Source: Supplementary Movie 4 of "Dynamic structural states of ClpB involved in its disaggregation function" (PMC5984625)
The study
The authors use high-speed atomic force microscopy (HS-AFM) to film single oligomers of purified Thermus thermophilus ClpB, an AAA+ ATPase known to assemble into ring-shaped hexamers, and ask how nucleotide, Walker-motif mutations and activity mutations affect their shape.

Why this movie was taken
It is one of five movies of the same protein at different ATP concentrations (10 μM to 3 mM); this one is at 2 mM ATP. The protein is ΔN-TClpB, which lacks the N-terminal domain and is treated as wild-type. For HS-AFM, samples were preincubated with 2 mM ATP at 55 °C for 1 min, adsorbed to bare mica and imaged in buffer at 25 °C, with the AAA2 side preferentially facing the mica. There is no fluorescent marker: the colour scale shows surface height, brighter being higher. Single panel, with one oligomer near the centre and other particles cut off at the edges. The printed clock runs from 0 to 35.5 s; scale bar 5 nm. The first frame is dimmed. The frame interval is not stated for this movie.

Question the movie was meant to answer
What shape does a ClpB oligomer have at 2 mM ATP, and does its shape or height profile change over time, and if so how and how often?

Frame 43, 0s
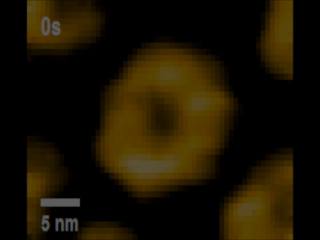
ClpB rescues aggregated proteins by pulling polypeptides through the central channel of a ring, normally a hexamer. Each ΔN-TClpB subunit stacks two ATPase modules, AAA1 and AAA2, with a coiled-coil middle domain projecting from AAA1. ATP binds at the interfaces between neighbouring subunits, so it both holds the ring together and, through hydrolysis, moves subunits relative to one another. In cryo-EM work, substrate-bound ClpB forms an asymmetric spiral whose pore loops grip the chain, with a flexible seam between its end subunits (PMC6546751). Here no substrate is listed, so any motion would reflect the ATPase machine itself. With AAA2 preferentially against the mica, the tip probably reads the AAA1 face. The ATP is millimolar, listed as 2 mM although the movie's opening card says 1 mM, and the question is whether the ring then holds one shape or switches among several. Each image takes 0.1 s.

At the start, the oligomer is a closed, slightly elongated ring, roughly 18 by 20 nm, around an off-centre pore. Its subunits do not stand at equal height: a broad ridge on one side and two smaller peaks across the pore rise above a lower flank, so it already departs from flat sixfold symmetry. That could mean staggered subunits, but tilt on the mica would also contribute. Individual subunits are not resolved, so I cannot count six, and the dimming prevents height comparison with later frames.

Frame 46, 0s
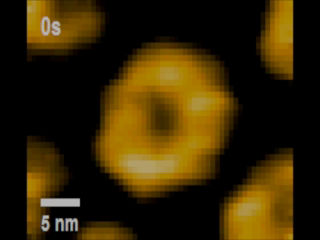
The ClpB ring has not moved: the clock still reads 0 s, and the ridge, the two peaks and the off-centre pore are unchanged. The overall brightening is the movie fading in, not the protein growing taller, so this interval says nothing about ATP-driven motion.

The clearer view does add some detail to the starting state. A third, weaker peak stands between the taller side peak and the broad ridge, so height varies in several steps around the ring. That would fit subunits, or pairs of them, sitting at different levels, though tilt on the mica is still possible. The ring wall is continuous, with no open seam at this resolution. The pore floor reads higher than the bare mica, but a tip too broad to reach down a narrow channel would give the same result, so it does not show that the channel is blocked.

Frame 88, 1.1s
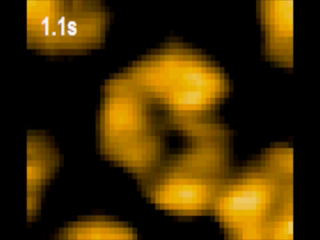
The ClpB oligomer is not holding one shape: within about a second one flank of its wall weakens and recovers more than once, and the whole ring then becomes strongly distorted. That flank, on the side away from the close neighbour, notches at 0.2 s, fills at 0.3 s and sinks to a narrow groove at 0.4 s, with a low bridge still across it. The wall is rounder by 0.6 s and sinks along another part of its rim by 0.8 s. The ring is still closed at 1 s, though its pore has become shallow. One image later, at 1.1 s, it has stretched into a high arc, a side lobe and a low segment leading to a raised lobe beside the neighbouring particle.

Loosened subunit interfaces would let blocks of subunits shift and tilt like this, probably as ATP is hydrolysed or exchanged, though tip force or contact with the neighbour could contribute. The large change takes no more than about 0.1 s, the time of one scan, so parts may have moved while the tip was crossing them. The lobes remain connected, so this looks like rearrangement rather than disassembly, although subunits cannot be counted. Fixed tilt on the mica, raised earlier, cannot explain peaks that keep relocating.

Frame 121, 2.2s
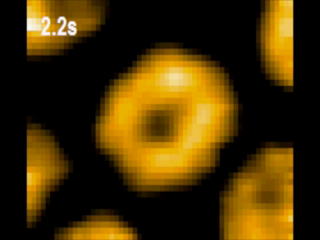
The ClpB oligomer recovers completely from its distorted state, which lasts only about 0.2 s, so that form was a reversible rearrangement and not the start of disassembly. At 1.2 s it is still broken into uneven lobes, with a tall peak beside the pore whose abrupt edges suggest that part moved while the tip was scanning it. By 1.3 s the lobes have already drawn back into a closed, elongated ring, and from 1.4 s to about 1.8 s it is rounder and fairly even in height. Probably the subunit interfaces re-engage as ATP, plentiful at millimolar concentration, occupies them again, though nucleotide state is not visible.

The closed ring is not fixed either. At 2 s the flank facing away from the close neighbour sinks and notches, so contact with that neighbour is not needed for this change; tip force remains possible. By 2.2 s that flank has risen again, while the opposite side carries a long, high ridge. The ring thus appears to dwell closed between brief excursions, but linking each to one hydrolysis event would be a guess.

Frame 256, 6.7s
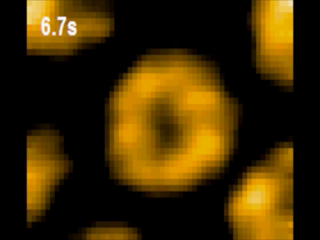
The ClpB oligomer now redistributes height around its rim while staying a closed ring in every 0.1 s image, so shape change does not require an interface to part. At 2.9 s it is a compact ring with a small, deep pore. Between 3.4 and 3.5 s the high side switches across the pore: the formerly tall far rim sinks to little more than half the height signal of the rest, and the rim opposite it rises. This lopsided form then dwells for almost 3 s, to about 6.2 s, with the pore becoming elongated along the way. It ends as abruptly as it began. At 6.3 s a very tall ridge stands on the neighbour-facing rim in a single image, and from 6.4 s the rim is more even, with the far rim restored.

The whole ring rocking on the mica could move the high side, but would not readily explain the changed pore, so subunits have probably shifted relative to one another. Other HS-AFM work on this protein separates closed from spiral rings by the height profile along the rim (PMC8376356); this long-lived uneven form might be of the spiral kind, but no seam is clear. The tall region jumps and then dwells, with no steady circuit that would suggest hydrolysis proceeding subunit by subunit. A thermophilic enzyme at 25 °C probably cycles slowly, which could allow such dwells.

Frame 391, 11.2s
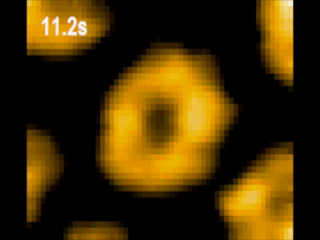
The ClpB oligomer stays a closed ring in every 0.1 s image while its subunits keep changing level, so the wall appears flexible without having to part. By 7.4 s the elongated pore has become compact and rounded, with raised segments on opposite sides of it. At 8.2 s the flank away from the close neighbour sinks beside the pore but does not open. The neighbour-facing side then rises into a ridge as the pore narrows at 8.9 s, and from about 9.6 s the highest point lies nearer that neighbour in most images. At 10.3 s this high group suddenly juts toward the neighbour and touches it through low material, leaving the ring pulled out of round. It is back in line at 10.4 s, with the peak weakened. By 11.2 s the peak is back farther along the same side.

The high point jumps in both directions, which gives no support to a steady one-way hydrolysis wave, though steps faster than an image could be missed. At 11.2 s both flanks of the pore stand high with lower wall between them, which simple rocking of a flat ring cannot produce. Subunit groups are probably shifting separately, perhaps with their nucleotide states. Because the 10.3 s swing coincides with contact, the neighbour or the tip could have pulled the group out.

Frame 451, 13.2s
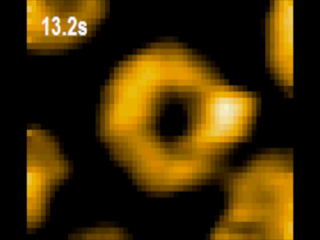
The ClpB ring stays closed for almost 2 s with only modest adjustments, then abruptly pushes one part of its wall outward. Until 12.9 s two raised segments usually persist on the flank beside the pore, on the side of the close neighbour. They dim at 12.5 s, when the wall there notches, and are back by 12.8 s. At 13.1 s the ring is still round, but low material already reaches from it to the neighbour. One image later, at 13.2 s, the raised segments have given way to a single, much taller lobe displaced outward by 2–3 nm, while most of the remaining rim is lower.

The pore widens at the same time and its floor now reads near the mica level, which supports the earlier suspicion that the tip could not reach down a narrower channel. A block of one or two subunits has probably swung out and up within about 0.1 s, straining its interfaces without visibly parting them, perhaps after a nucleotide change. Contact precedes the swing and the neighbour loses its own tall peak in the same interval, so a pull between the particles, or tip force, could well contribute.

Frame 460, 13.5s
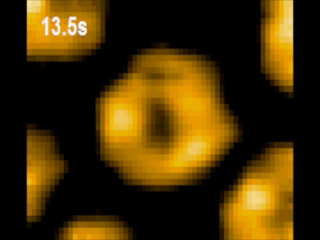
The ClpB ring takes the pushed-out block straight back in, so the swing strained the subunit interfaces only briefly and reversibly. By 13.3 s, about a tenth of a second later, the wall is round and closed, and its pore is narrower with a floor that again reads above the mica. Return this fast suggests the interfaces act like springs around a preferred closed form. Because it was so short-lived, the excursion may have been a thermal fluctuation or a tip-induced push rather than a full hydrolysis step.

The ring does not become even, however. A tall peak forms on the side facing the close neighbour and stays through 13.5 s, while the pore elongates. By 13.5 s a second peak has risen across the pore, and the rim farthest from that neighbour has sunk into a shallow notch without opening. Two opposite high segments recall the 11.2 s form, so this arrangement may be a recurring state, probably of separately moving subunit groups.

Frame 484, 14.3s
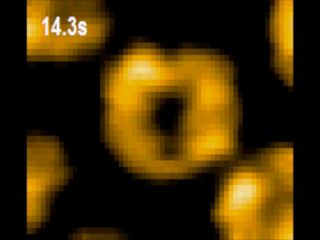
The ClpB ring first rebuilds a fuller, rounder closed form, then loosens around its pore without parting. By 13.6 s the sunken rim has risen again, though the ring is briefly elongated. From 13.8 to 14 s it is round, with several raised segments and its highest part still facing the close neighbour. Most of the ring thus repeats one arrangement for a few tenths of a second, as expected if the subunit interfaces settle into a preferred state.

At 14.2 s the rim drops to a lower, more even height. By 14.3 s the pore is wide and reads near mica level, a tall peak stands on the side away from that neighbour, and the outer wall beside it is notched. Subunit groups have probably spread outward and tilted, perhaps after nucleotide turnover, although the neighbour now nearly touches the ring and could be pushing or pulling it. High segments again oppose each other, but along a different axis from 13.5 s, which weakens the idea of one recurring state with fixed subunit positions.

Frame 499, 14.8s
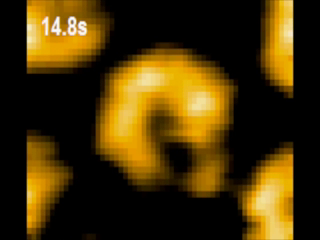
The ClpB ring now truly opens, and stays open for about 0.4 s, so the loosening at 14.3 s was probably a prelude to interface failure. By 14.4 s the far rim of the widened pore has sunk almost to mica level, leaving a tall arc joined by a low bridge to a block near the close neighbour. At 14.5 s that block drops while the adjoining end of the arc rises to the highest peak, a sharp step between adjacent parts. It remains a low tail through 14.7 s, then partly regains height by 14.8 s, when only low material spans the gap.

Probably one or two subunits have lost contact on one side and tilted down or become mobile under the tip, rather than leaving. The step recalls the seam of spiral disaggregases, but the open gap lies on the block's other side. This lasting opening weakens my spring-like picture of rapid return. A nucleotide change could trigger it, though tip force or the neighbour's pull remains possible.

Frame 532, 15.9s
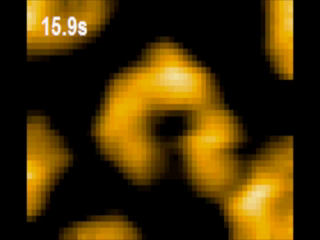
The open ClpB ring repeatedly loses and regains its loosened sector, so the gap behaves as a mobile flap rather than healing in one step. At 14.9 s only faint fragments lie where the block was, and at 15 s just a curved arc remains, with that place reading at mica level. Faint, abruptly edged material is back at 15.1 s, and at 15.2 s the ring is almost complete except for a low seam. It then falls open again: the block points outward at 15.3 s and is reduced to low fragments at 15.4 s, before a nearly closed ring returns at 15.5 s.

Fragments in the images on either side of the 15 s loss, and such quick returns, suggest the same one or two subunits were mobile or briefly detached and then rebound, though exchange with subunits from solution cannot be excluded. My earlier "rather than leaving" was too confident. The arc's extreme height at 15 s is partly frame-wide, since neighbours brighten too.

Repair is uneven: the block rejoins one arm firmly, but a low seam persists on its other side through 15.7 s. By 15.9 s that seam has deepened and the block has shifted into contact with the close neighbour, which may be pulling it; ATP turnover could also have weakened the interface.

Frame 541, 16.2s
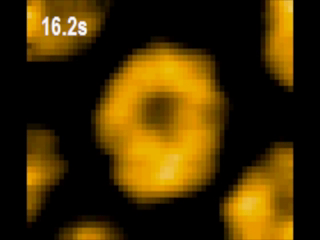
The ClpB ring ends its long open spell by closing completely, first swinging its loose end across the gap and then locking the whole wall. At 16 s the displaced block resolves into two parts: a tall peak beside the pore and a lower lobe where the gap had been, outside the ring line and linked by low material to both ring arms and to the close neighbour. The loose sector therefore probably contains at least two subunits moving separately, although the lobe could also be protein arriving from solution.

At 16.1 s the peak and lobe rise and the opposite arm's end forms its own peak, but the wall there is still low. Within about 0.1 s these parts merge into a fairly even closed ring, thickest and highest at the former seam. This abruptness suggests cooperative re-engagement of several interfaces, perhaps aided by ATP binding. The ring separates clearly from the neighbour at the same moment, so release from that contact may also have allowed closure.

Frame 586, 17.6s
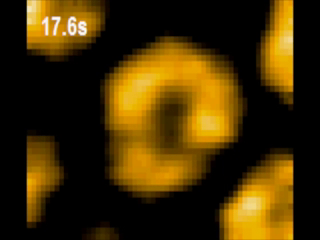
The closed ClpB ring does not stay locked, and this time it loosens on two sides at once. At 16.4 and 16.5 s it stands as two high arcs offset sideways, joined only by low material on both flanks of the pore. My "locking the whole wall" at 16.2 s was therefore too strong. The split persists in two successive images, so it is unlikely to be only one arc slipping while the tip crossed it, although the abrupt edges mean the offset may be exaggerated. Other HS-AFM work on this protein describes a half-spiral form, like a dimer of trimers with seams on opposite sides (PMC8376356), and this shape resembles it. The arcs have largely rejoined by 16.6 s, and by 16.9 s the ring is nearly even around an oval pore.

Height then concentrates stepwise: opposite flanks rise at 17.2 s, and a single peak dominates beside the pore by 17.4 s, facing the close neighbour. At 17.6 s the wall drops sharply past that peak, and a second saddle lies across the pore, leaving a lowered segment between two weak junctions. Probably a subunit group has tilted down as its interfaces loosened, perhaps with nucleotide turnover. A clear gap separates ring and neighbour, so continuing contact is not needed, though tip force remains possible.

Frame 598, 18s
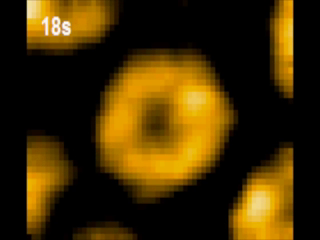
The ClpB ring re-engages both weak junctions by 17.8 s, so loosening on two sides was again reversible. The lowered segment rises back into line, the wall becomes continuous and the pore contracts to a compact oval. Such joint recovery fits coupled interfaces: once one re-forms, the next is held in better register, probably with bound ATP stabilising the contacts.

The repaired wall still yields at one of the same places. At 17.9 s a shallow saddle reappears between the tall peak and the segment nearer the close neighbour, then fills by 18 s without opening, so this junction may be slower to settle than the others. The tall peak persists on its flank but ends slightly farther from the neighbour, more like a tilting subunit group than height passing around the ring. Low material briefly juts from the outer wall at 17.9 s and remains as a faint fringe; it could be a mobile domain or loosely bound protein.

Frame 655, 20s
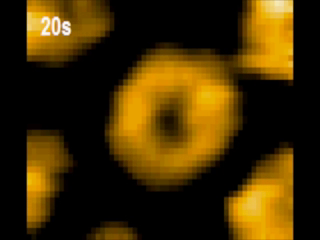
The ClpB ring mostly stays closed, but its highest subunit group keeps changing place and the ring is once pulled sharply out of shape. By 18.4 s the tall peak has sunk into a more even wall, with the neighbour-facing rim slightly highest. A peak across the pore at 18.7 s gives way within 0.1 s to one back near the starting flank, and height then jumps between the neighbour-facing rim and that flank until it dwells beside the neighbour from 19.3 to 19.7 s. By 20 s it is again near the starting flank, though weaker. These jumps go both ways and often straight across the pore, so they do not look like hydrolysis passing from subunit to subunit around the ring.

At 19.1 s a tall block presses against the close neighbour while a segment across the pore is displaced outward beside a low, notched part of the rim. The ring is round again at 19.2 s, so the strain was brief; contact with the neighbour could have caused it. Smaller projections appear beside a notch at 18.7 s and as a sharp spur at 19.4 s, possibly mobile middle domains or shifting subunits. By 20 s the rim is lower and its pore deeper, as another particle moves in and touches it through low material.

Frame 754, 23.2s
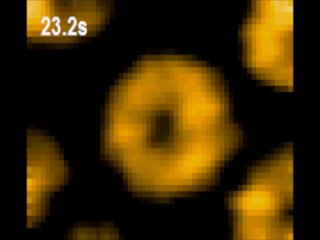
The ClpB ring yields repeatedly at one junction and heals within a few tenths of a second, so a weak interface can reopen without the ring coming apart. The flank beside the high segment, on the side away from the close neighbour, sinks to a low notch at 20.2 s and is whole again at 20.3 s. After the pore has stretched into a slit at 21.1 s, the same place fails more deeply. From 21.6 to 21.8 s only a low bridge remains, the high segment has shifted outward beside it, and the pore reads at mica level. The wall is joined again at 21.9 s, but at 22 s the pore runs deep into a different part of the rim, facing the particle that made contact at 20 s. By 22.2 s the wall has regained height, and by 23.2 s the ring is rounder, with three separate peaks.

One interface probably slackened, perhaps after nucleotide turnover, while the others held the ring, and strain then moved to another. The first notch lies away from the 20 s contact, so a direct pull there is unlikely, but low material links ring and particle around 22.1 s, when a pull is possible. Tip force remains possible throughout. A low outward bump on the far side of the pore persists through most of these images, possibly a middle domain or a displaced subunit edge.

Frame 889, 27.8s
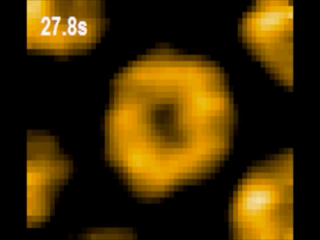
The ClpB ring stays closed in every 0.1 s image, with two subunit groups facing each other across the pore and usually standing highest. One keeps its place throughout, though its height varies. The other stays on the opposite flank until 25.5 s, shares its height with an adjacent segment at 26.3 s, and has largely passed it to that segment by 27 s, where the peak remains, though lower, at 27.8 s. Rigid rotation would move both peaks, so subunits on one side have probably changed level locally, perhaps with nucleotide state.

The wall still strains. At 24.7 s a peak rises on the neighbour-facing side beside a notch, touching the close neighbour through low material, and the pore widens at 24.8 s as that contact is lost. At 25.5 s a shallow groove runs from the pore into the wall, without opening. By 26.3 s the wall there is even again, and by 27 s the outward bump has merged into the outline, more like a displaced subunit edge than a permanent projection. Clear gaps separate ring and neighbours during the later height exchange, so contact is not needed for that, although contact or tip force could contribute to the 24.7 s strain.

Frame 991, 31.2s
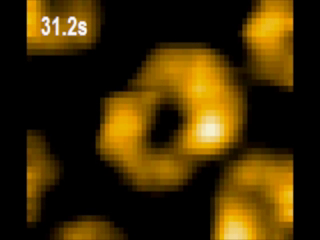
The ClpB ring loses its stability, opening several times for about 0.1 s and closing again each time. It is closed until 28.6 s, but at 28.7 s the wall breaks into three lobes around a pore at mica level. It is compact and nearly triangular at 28.8 s, and at 28.9 s shows a very even, roughly six-cornered outline. This fits a hexamer with its interfaces well engaged, though subunits cannot be counted. The even form is short-lived: a group on the neighbour-facing flank rises at 29.1 s and juts out at 29.2 s. The ring is level again from 29.3 to 29.6 s, and at 29.7 s it breaks into separate raised blocks.

At 30 s a groove runs from the pore into the wall, and from 30.1 to 30.4 s a tall peak stands beside a sinking junction on the neighbour-facing rim. The pore almost disappears at 30.8 s, the wall on the peak's side is hollowed at 30.9 s, and the ring is closed at 31 and 31.1 s. So weakness appears at several junctions, perhaps because strain or nucleotide turnover passes between interfaces.

At 31.2 s a high arc ending in a very tall peak faces a separate block, with only low material joining them. This resembles the 16.4 s form, so splitting into two arcs may be a recurring way to yield. Neighbours lie close by then, but the 28.7 and 29.7 s breaks formed with clear gaps. Tip force remains possible.

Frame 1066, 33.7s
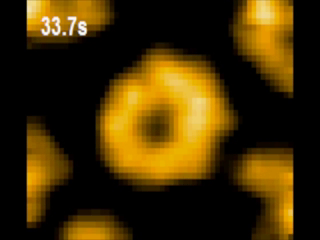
The ClpB ring keeps one subunit group raised beside a junction that opens again and again, then loses the opposite sector from view and rebuilds it. At 31.3 s the wall just past the tall group opens to mica level. It stays low through 31.9 s, almost opens at 32 s, is bridged from 32.1 to 32.7 s and opens once more at 32.8 s. Each time the tall end stands on the same side of the gap and the other end tapers low. That is closer to the seam of a spiral disaggregase than the 14.5 s form. Other HS-AFM work on this protein describes neighbouring subunits parting along one seam to give open rings (PMC8376356), although height does not descend steadily here, so a true spiral is unproven.

The ring is closed at 32.9 s, but at 33 and 33.1 s the wall across the pore from the tall group is gone, leaving a high arc and a low block. At 33.2 s a raised block fills that place, and by 33.3 s the circuit is complete, although the tall group's other side is grooved. Subunits that return this fast were probably mobile or tethered, though exchange cannot be excluded. The group juts outward at 33.4 and 33.5 s, then by 33.7 s merges into a continuous ridge around a smaller pore, as if interfaces re-engaged together, perhaps with ATP binding. Low material touches a neighbour at 33.1–33.5 s, but the 32, 32.8 and 33 s openings preceded it; tip force remains possible.

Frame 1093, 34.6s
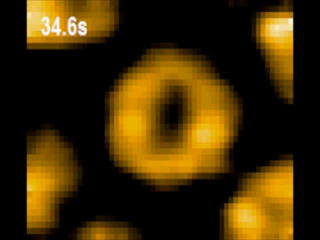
The closed ClpB wall lasts only about 0.1 s before one subunit group swings out again, so the joint re-engagement I suggested at 33.7 s did not lock the ring. By 33.8 s the ridge has collapsed into one tall block displaced outward beside a low, still connected junction, and the pore reads at mica level. The block is partly drawn in at 33.9 s and juts outward as a point at 34 s, but by 34.1 s it is back in line and the junction has regained height. This resembles the swing and return of 13.2 to 13.3 s, but lasts about 0.3 s, and here with a gap to the neighbours, so contact is not needed. The remaining interfaces probably act as a tether, though tip force remains possible.

The high point then sits farther along the same flank, weakens by 34.5 s, and by 34.6 s faces a lower peak across a slit-like pore. Opposed high groups are thus a recurring form. The nearest particle changes shape abruptly at 34.5 to 34.6 s while this ring stays closed, so the two need not move together.

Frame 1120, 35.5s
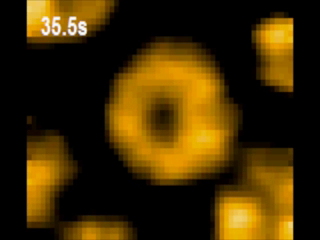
The ClpB ring ends the movie closed, and it stays closed in every image here while its subunit groups make small adjustments. By 34.7 s the slit-like pore has shortened to a compact oval, and the highest group has shifted slightly along its flank as a pointed corner juts from the wall there. The peak is back near its starting place by 34.9 s, leaving only a low spur, which blends into a shallow bulge by 35.2 s. A middle domain or subunit edge probably swung out without breaking an interface.

The far rim also rises, so from 34.9 to 35.3 s three raised segments surround the pore before the heights become more even. The opposed pair is therefore not fixed. Over the whole movie, millimolar ATP accompanies a mostly closed but uneven ring that opens in clusters, usually for a few tenths of a second or less and once for almost 2 s. Linking those changes to individual hydrolysis events would require comparison with other ATP levels and the mutants, since tip force remains possible.

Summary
ClpB subunits are held in a ring by nucleotide-binding interfaces, so ATP binding and hydrolysis can both stabilise the ring and move its parts. Here one ΔN-TClpB oligomer at millimolar ATP (listed as 2 mM, though the opening card says 1 mM) is mostly a closed, roughly round ring whose rim is rarely level. It distorts into connected lobes at 1.1–1.2 s and is closed again by 1.3 s. It then stays closed for 13 s, including an almost 3 s dwell with one rim low (3.5–6.2 s) and a 0.1 s outward swing of a block at 13.2 s. The longest disruption runs from 14.4 to 16.1 s: the wall opens, a sector is missing from view at 15 s, and the ring nearly closes and reopens before closing at 16.2 s. It splits into two arcs at 16.4–16.5 s. One flank fails at 20.2 and 21.6–21.8 s. From 28.7 to 33.4 s it opens again and again, losing another sector at 33–33.1 s, yet it recovers each time and ends closed at 35.5 s. Loosening and re-forming interfaces probably underlie this, but nucleotide state is not visible.

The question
The movie answers the question largely. The oligomer is a closed, uneven ring that reversibly adopts open, two-arc and lopsided forms. Other work on this protein sorts HS-AFM images into open, closed, spiral and half-spiral classes, the last with two opposite seams (PMC8376356); the open and two-arc forms here fit that scheme, while a true spiral is unproven. In about one image in nine (41 of some 356, each 0.1 s) some part of the wall falls below half its typical height. These openings last from one image to 1.8 s and are irregular: nearly all fall in two bursts (14.4–16.5 and 28.7–33.4 s), with brief ones at 1.1, 20.2 and 21.6–22 s. Heights within the closed wall change from image to image, with no consistent direction around the ring. By the same measure the wall is low in about 2% of images of the companion ring at 10 μM, 6% at 500 μM and 24% at the next higher ATP (listed as 3 mM, card 2 mM). This agrees with ATP promoting opening, but one ring per condition, unequal image quality and the label conflict make it suggestive only.

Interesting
First, both bursts open mainly at the same neighbour-facing side of the ring, about 15 s apart, and a tall end often stands on the same side of the gap (14.5–15.4 and 31.3–32.8 s). The ring may keep one persistently weak seam with a consistent step, as in a spiral. Contact is a rival: openings are commoner when the ring touches that neighbour (about 23% of images against 10%), though most occur without contact. Confidence is low to moderate. Gap positions in isolated rings, with one subunit marked, would test it.

Second, sectors vanish at 15 s and 33–33.1 s and material is back within 0.1–0.2 s. Mobile or tethered subunits are more likely than replacement, but a companion movie labelled subunit shuffling shows a ring breaking into arcs that join a neighbouring fragment, so exchange is possible for this protein. Confidence is moderate for the loss from view, low for exchange. Mixing subunits carrying a height tag would reveal it.

Third, high groups sometimes face each other across the pore (11.2, 13.5, 25.5, 34.6 s), and the ring sometimes splits into two arcs (16.4, 31.2 s). Opposite interfaces might be coupled, as in a dimer of trimers, but the two-fold tendency in closed rings is weak. Confidence is low. Angular height correlation over many rings, compared with hydrolysis-deficient Walker B mutants, would test it.

